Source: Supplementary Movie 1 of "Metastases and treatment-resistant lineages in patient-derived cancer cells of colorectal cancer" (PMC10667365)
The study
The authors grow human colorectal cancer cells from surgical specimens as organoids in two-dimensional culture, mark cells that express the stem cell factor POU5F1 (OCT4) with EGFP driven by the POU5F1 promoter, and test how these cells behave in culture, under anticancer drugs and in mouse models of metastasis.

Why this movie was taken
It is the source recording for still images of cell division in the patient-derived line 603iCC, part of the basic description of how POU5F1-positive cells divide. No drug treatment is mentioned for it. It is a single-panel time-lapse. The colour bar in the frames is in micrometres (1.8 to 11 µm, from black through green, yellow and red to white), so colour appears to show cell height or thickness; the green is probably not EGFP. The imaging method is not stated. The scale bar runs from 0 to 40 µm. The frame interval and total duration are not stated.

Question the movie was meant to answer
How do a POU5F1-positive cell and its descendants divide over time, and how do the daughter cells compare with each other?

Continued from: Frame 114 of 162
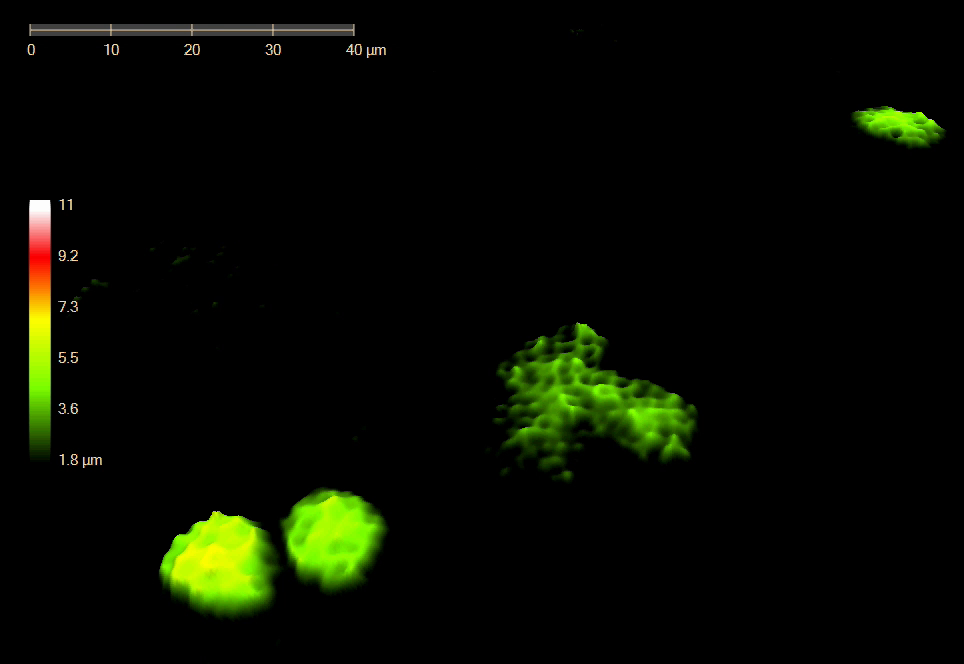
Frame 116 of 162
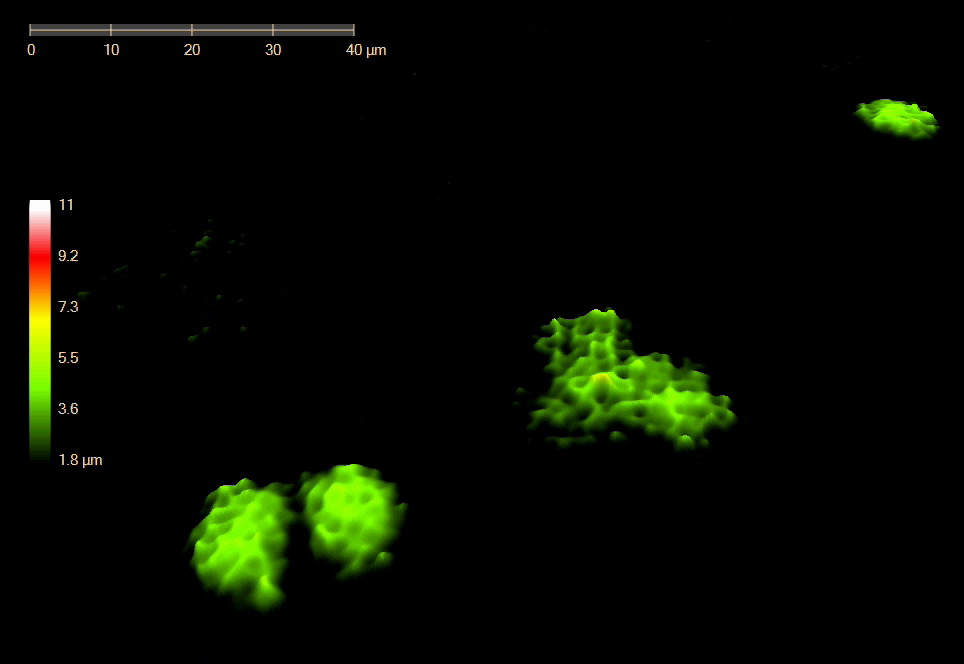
The two newest daughters are finishing their exit from mitosis, and the height difference between them has almost gone. The taller one drops from about 6 µm to 4 to 5 µm by frame 115, matching its sister, which supports a brief lag in respreading rather than lasting asymmetry. Both put out small protrusions at their margins, and the formerly taller cell lengthens to about 16 µm, as cells do when they rebuild actin-driven edges and adhesions.

A faint, low link now spans part of the gap between them. It could be an uncut midbody bridge or, since it appears only as they spread, newly touching lamellae, so abscission remains uncertain.

The three thin cells stay joined and fill in the notch between them, probably by spreading along their contacts; their individual borders are lost. This trio and the new pair both shift a few micrometres the same way, while the field-edge cell moves less, so drift and crawling cannot be fully separated.

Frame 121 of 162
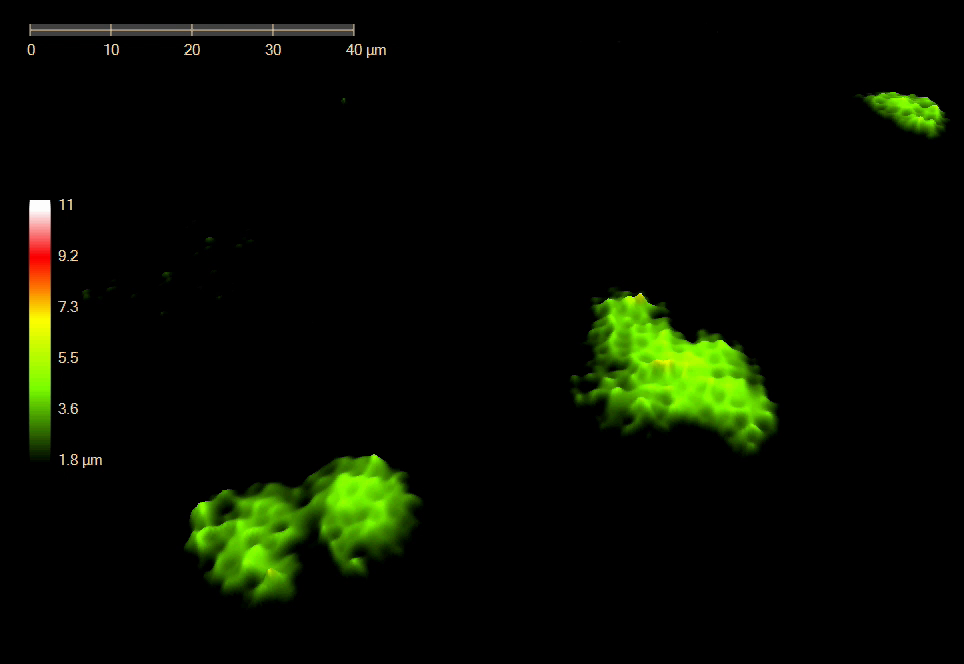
The three-cell cluster is crawling as a unit away from the newest pair while growing thicker. It moves about 5 µm, whereas the field-edge cell shifts only about 1 µm, so drift explains little of this. Its low, ragged fringe on the trailing side mostly pulls in, and much of the group rises from about 3 to 3.5 µm to 4 to 4.5 µm. Rear contraction and tighter cell contacts probably contribute, along with interphase growth. A ridge near 5.5 to 6 µm persists at its centre, perhaps where cells press together or overlap. No cell approaches mitotic height.

The newest daughters are rejoining as they spread. Their faint link flickers, then becomes a low neck roughly 4 µm wide by frames 120 to 121, which favours touching lamellae over a midbody bridge alone; abscission remains unresolved. One daughter broadens and thins to about 3 to 4 µm, while its sister stays rounder and slightly taller. Earlier differences of this kind reversed, so this is probably uneven spreading.

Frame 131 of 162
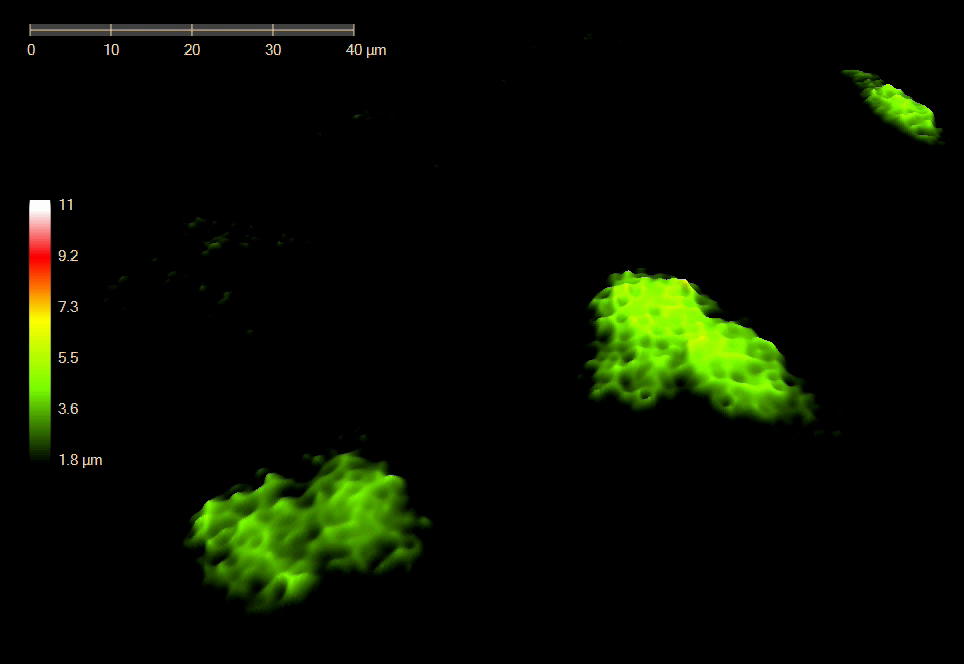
The three-cell cluster loosens and then tightens again without fully dispersing, which suggests that each cell crawls on its own while weak contacts hold the group together. By frame 123 a cleft partly separates the thin trailing cell, and by frame 126 all three outlines are distinct, with that cell almost isolated. It then rejoins the neighbour beside it, and by frame 131 their border is lost. The central ridge fades as the cells part and returns at their junction as they close up, supporting the idea that they press together or overlap there.

The trailing cell looks smaller and thinner, near 3 to 3.5 µm against 4 to 5 µm, possibly from uneven partition in a three-way division or from hidden thin cytoplasm. The cell on the far side stretches a low tip outward, probably a protrusion.

The newest daughters broaden their contact to about 10 µm, and the rounder one flattens to match its sister, so that difference was also temporary. No cell rounds for mitosis.

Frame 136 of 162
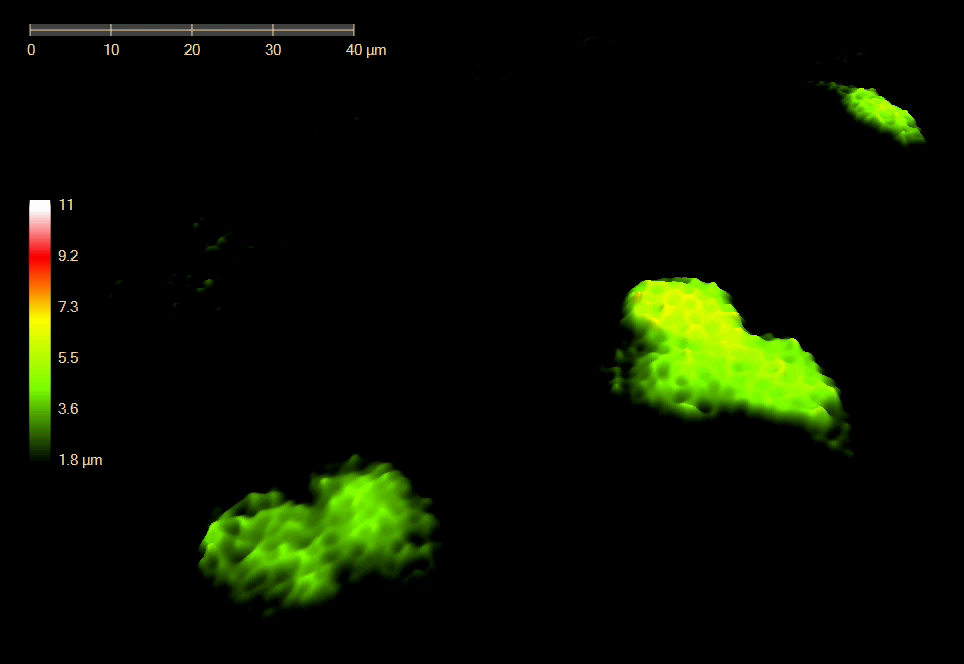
The three-cell cluster pulls itself into one compact, thicker mass while crawling further from the newest pair. It advances about 4 µm as the field-edge cell shifts slightly the opposite way, so drift cannot explain this. The notch between the cells fills and their borders disappear, while the thin trailing cell narrows to a low, ragged fringe. Traction at the front, rear contraction and tighter contacts would probably do this.

From frame 133 the thickening builds where the trailing cell's neighbour lies, reaching about 5.5 to 6.5 µm by frame 136. Because the height now extends well beyond the old junction, overlap there is no longer a sufficient explanation. Contraction, stacking on the trailing cell or early rounding could add to it. These cells were born about 52 frames ago, near the earlier intervals of roughly 50, so mitosis may be close, but none approaches 11 µm.

The newest daughters stay joined and flat, still closely matched.

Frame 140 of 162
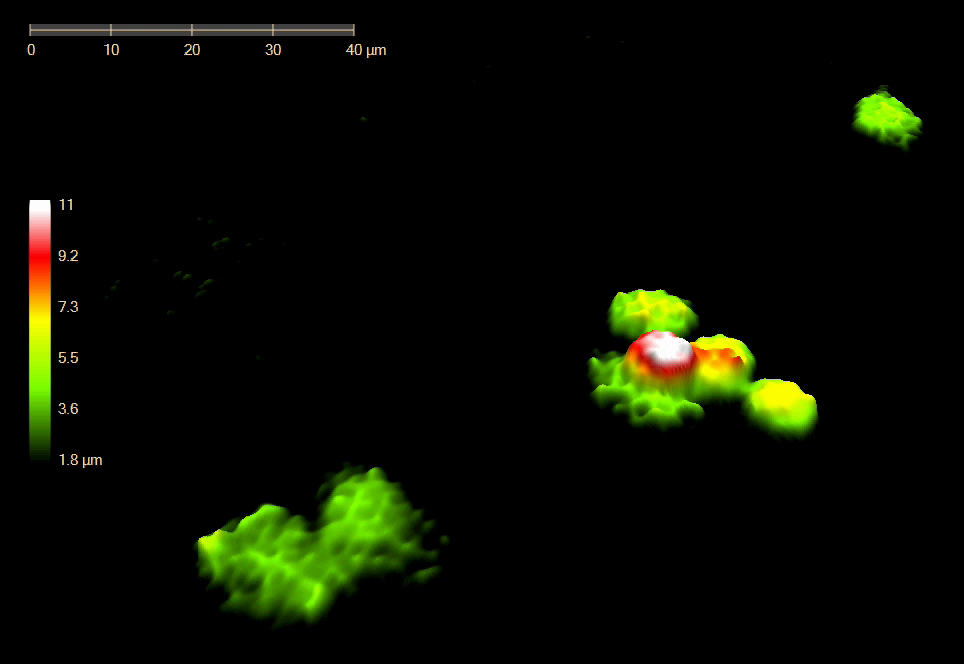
Two of the three clustered cells divide almost in synchrony, while the thin trailing cell stays flat in interphase. Both round within a frame or two, reaching about 9 to 11 µm by frames 137 to 138, so the thickening at frame 136 was probably early mitotic rounding. By frame 139 each has split into two tall lobes, consistent with rapid actomyosin furrowing in two ordinary two-way divisions. Low links remain, so abscission may be incomplete.

By frame 140 three of the four new cells have dropped to about 5 to 8 µm, while one stays near 11 µm above the thin cell's ragged skirt. As at frame 65, a cell resting on or against a neighbour may be slow to find free substrate.

The dividing pair cycled about 55 frames after frame 84, as sisters might. The thin cell keeps the place of the lobe that flattened first at frame 85, so it is probably that same cell. If it is the granddaughter that perched on its aunt, only the other two were born at frame 84 and it is already about 75 frames old; if it is the third product of a tripolar division, chromosome imbalance could have slowed it. Its delay does not establish a different fate.

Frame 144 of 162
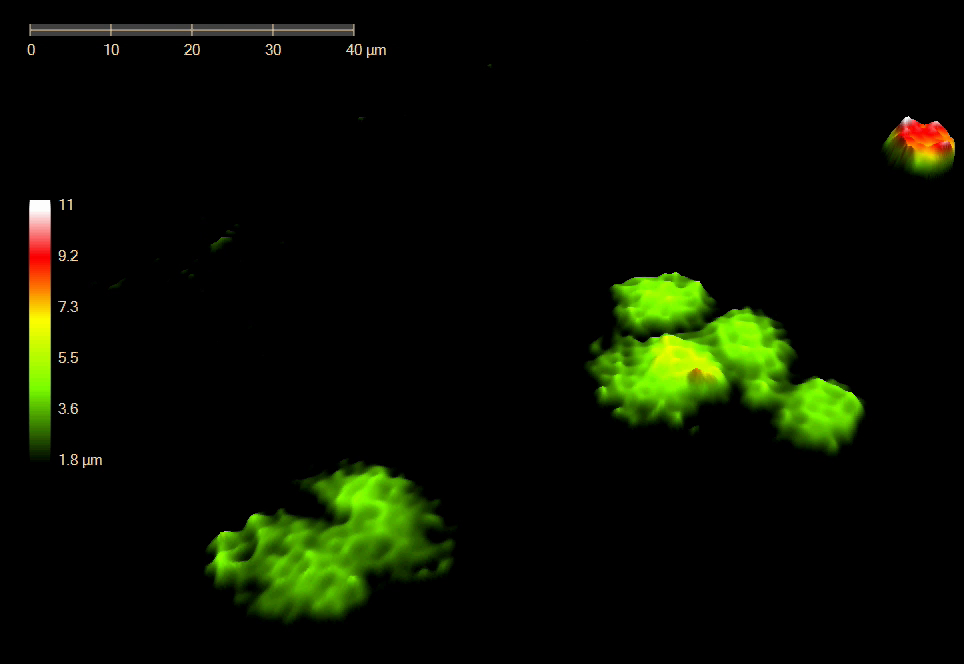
The four newborn cells are completing mitotic exit, and the slow one finally flattens. Three settle to about 4 to 5 µm by frame 143, while the cell perched on the thin neighbour sinks from about 11 to 7 µm by frame 143 and to mostly 5 to 6 µm by frame 144. Its border with that neighbour is lost, so here one low mound hides two cells. This is the same sequence as at frames 65 to 73, which shows that a newborn can vanish into a neighbour's outline without fusing with it, although it cannot exclude fusion in the earlier mound. A small peak near 8 µm persists on its flank, perhaps a bleb, ruffle or midbody remnant. The outermost cell moves outward as its neighbour lengthens toward it; a low link between them could be touching lamellae or an uncut bridge.

The field-edge cell jumps from about 4 to 5 µm at frame 143 to 9 to 11 µm at frame 144, probably rounding for mitosis. No furrow shows, so detachment or death remains possible. The older pair stays flat and joined.

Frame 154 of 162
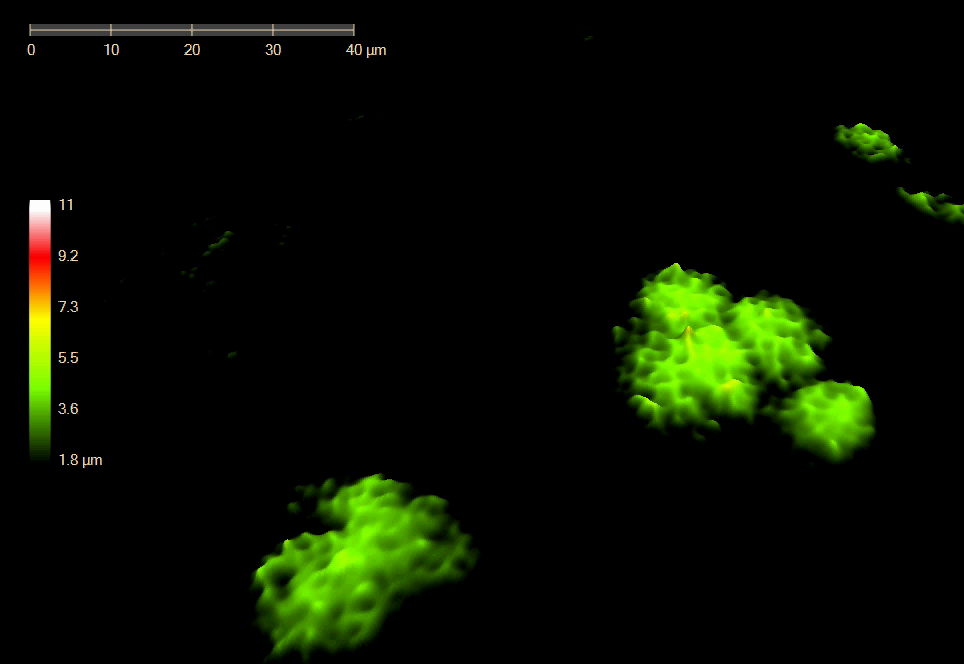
The field-edge cell divides, so its rise at frame 144 was mitotic rounding rather than detachment or death. It reaches 11 µm or more at frames 145 to 147, and at frame 148 it has split into two bodies that are both still about that tall. By frame 149 they stand near 6 to 7 µm, and by frame 151 both are flat at about 3 to 4 µm. Rounding, splitting and respreading therefore take only a few frames here too, in a cell with no visible tie to the founder's lineage.

In the five-cell cluster, the mound sinks to about 4 to 5 µm by frame 146 and its neighbours close in, probably as spreading edges meet and cadherins hold them. Most borders disappear, and low ridges near 6 µm form where cells press together. The outermost newborn stays compact, joined at most by a faint link.

The slow thin cell, its outline now hidden, shows no rounding 70 frames after frame 84, or 90 after frame 64 if it was born then. Either age exceeds the 49 to 55 frames of most cycles here, suggesting a delayed cycle or arrest. The older pair stays low and joined, its outline more compact.

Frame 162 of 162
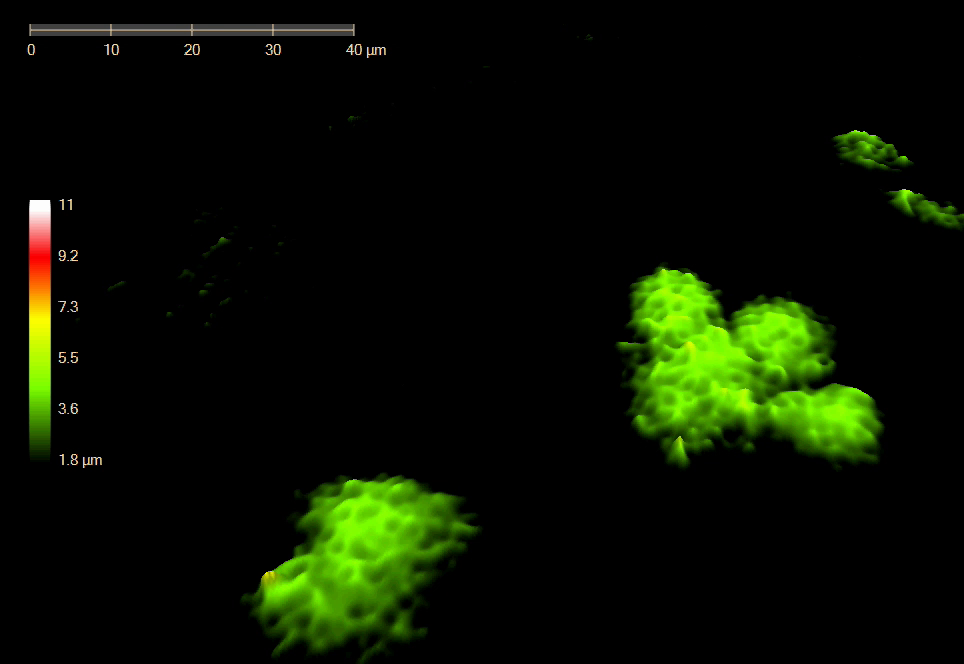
The outermost newborn is rejoining its relatives, so the five-cell cluster is probably continuous again as the movie ends. At frame 154 only a faint link reached it. The cell then stretches toward the group, from about 11 to 14 µm long, and by frame 162 a low neck several micrometres wide connects them. Spreading lamellae probably met there, with cadherins perhaps stabilising the contact. The other clefts in the cluster persist.

No cell rounds up. The older pair stays about 3.5 to 5 µm high and broadly joined, although it is nearly 50 frames past its division and close to the usual cycle length. The slow thin cell remains hidden in the cluster, with no sign of rounding about 78 frames after frame 84, which strengthens the case for delay or arrest.

The founder has thus left probably seven descendants: most divide at similar intervals, often in step, with one clear laggard. Height alone cannot show whether that cell differs in POU5F1 expression or fate.

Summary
Human colorectal cancer cells of line 603iCC alternate between flat, crawling interphase and brief mitosis. In mitosis they become rounder and taller, probably through weakened adhesion, cortical tension and osmotic pressure, then furrow and respread. Height therefore reports division, although the spindle and contractile ring are unseen.

The founder rounded at frame 7 and split at frame 9. Its larger daughter rounded at frame 63 and split at frame 64, leaving one granddaughter flat and its twin perched on the aunt. That mound rounded at frames 82 to 83 and separated into three cells at frame 84. The spread granddaughter rounded at frames 111 to 112 and split at frame 113. Two clustered cells divided together at frames 137 to 139, while a thin neighbour stayed flat. By frame 162 the founder had probably seven descendants, in a five-cell cluster and a joined pair. Between divisions, relatives repeatedly separated and rejoined, suggesting weak, reversible contacts. An unrelated cell rounded at frame 144 and split at frame 148.

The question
The movie answers this partly. It clearly shows repeated division, with rounding, splitting and respreading usually taking only a few frames (7 to 11, 111 to 115, 137 to 143). Most daughters resemble each other at birth, and early height differences fade (frames 114 to 131).

Timing is less uniform. The founder's daughters nearly matched just after the split, but by frame 24 one covered about 1.5 times the other's area at equal height. The larger divided about 55 frames after birth; the smaller, on the ordinary reading of frame 84, took about 75. Of the larger one's daughters, the spread one divided after about 49 frames, while its perched twin probably never did within the movie. The two cells that divided at frame 139 took about 55. Height shows neither POU5F1 expression nor fate, so symmetry of stem-like identity is unanswered.

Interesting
First, the thin cell never visibly rounds after frame 84. It can be followed back to the lobe that flattened first at frame 85. If it is the perched twin born at frame 64, it has gone about 98 frames without dividing and barely grew while its sister did. It could be quiescent, arrested or slowed by chromosome imbalance. The delay is fairly secure, its cause unknown; FUCCI and POU5F1-EGFP imaging with p21 staining would test it.

Second, three lobes arise almost together at frame 84. Either the aunt divided beside her niece, or one cell divided tripolarly. The second needs the niece, clearly cut off at frame 64, to have fused back with her aunt. I lean to the first, because it fits the cell count, and at frame 144 a similar mound also hid two cells. The small, similar sizes of the three and the lack of a flat bystander at frame 82 argue the other way. Labelled histones, membranes and centrosomes would decide it.

Third, two clustered cells divide almost in step at frames 137 to 139. They may be sisters inheriting similar cell-cycle regulators, or contact may coordinate them; chance remains possible with one pair. Tracking many pairs, comparing separated with touching sisters and unrelated neighbours, would distinguish these.

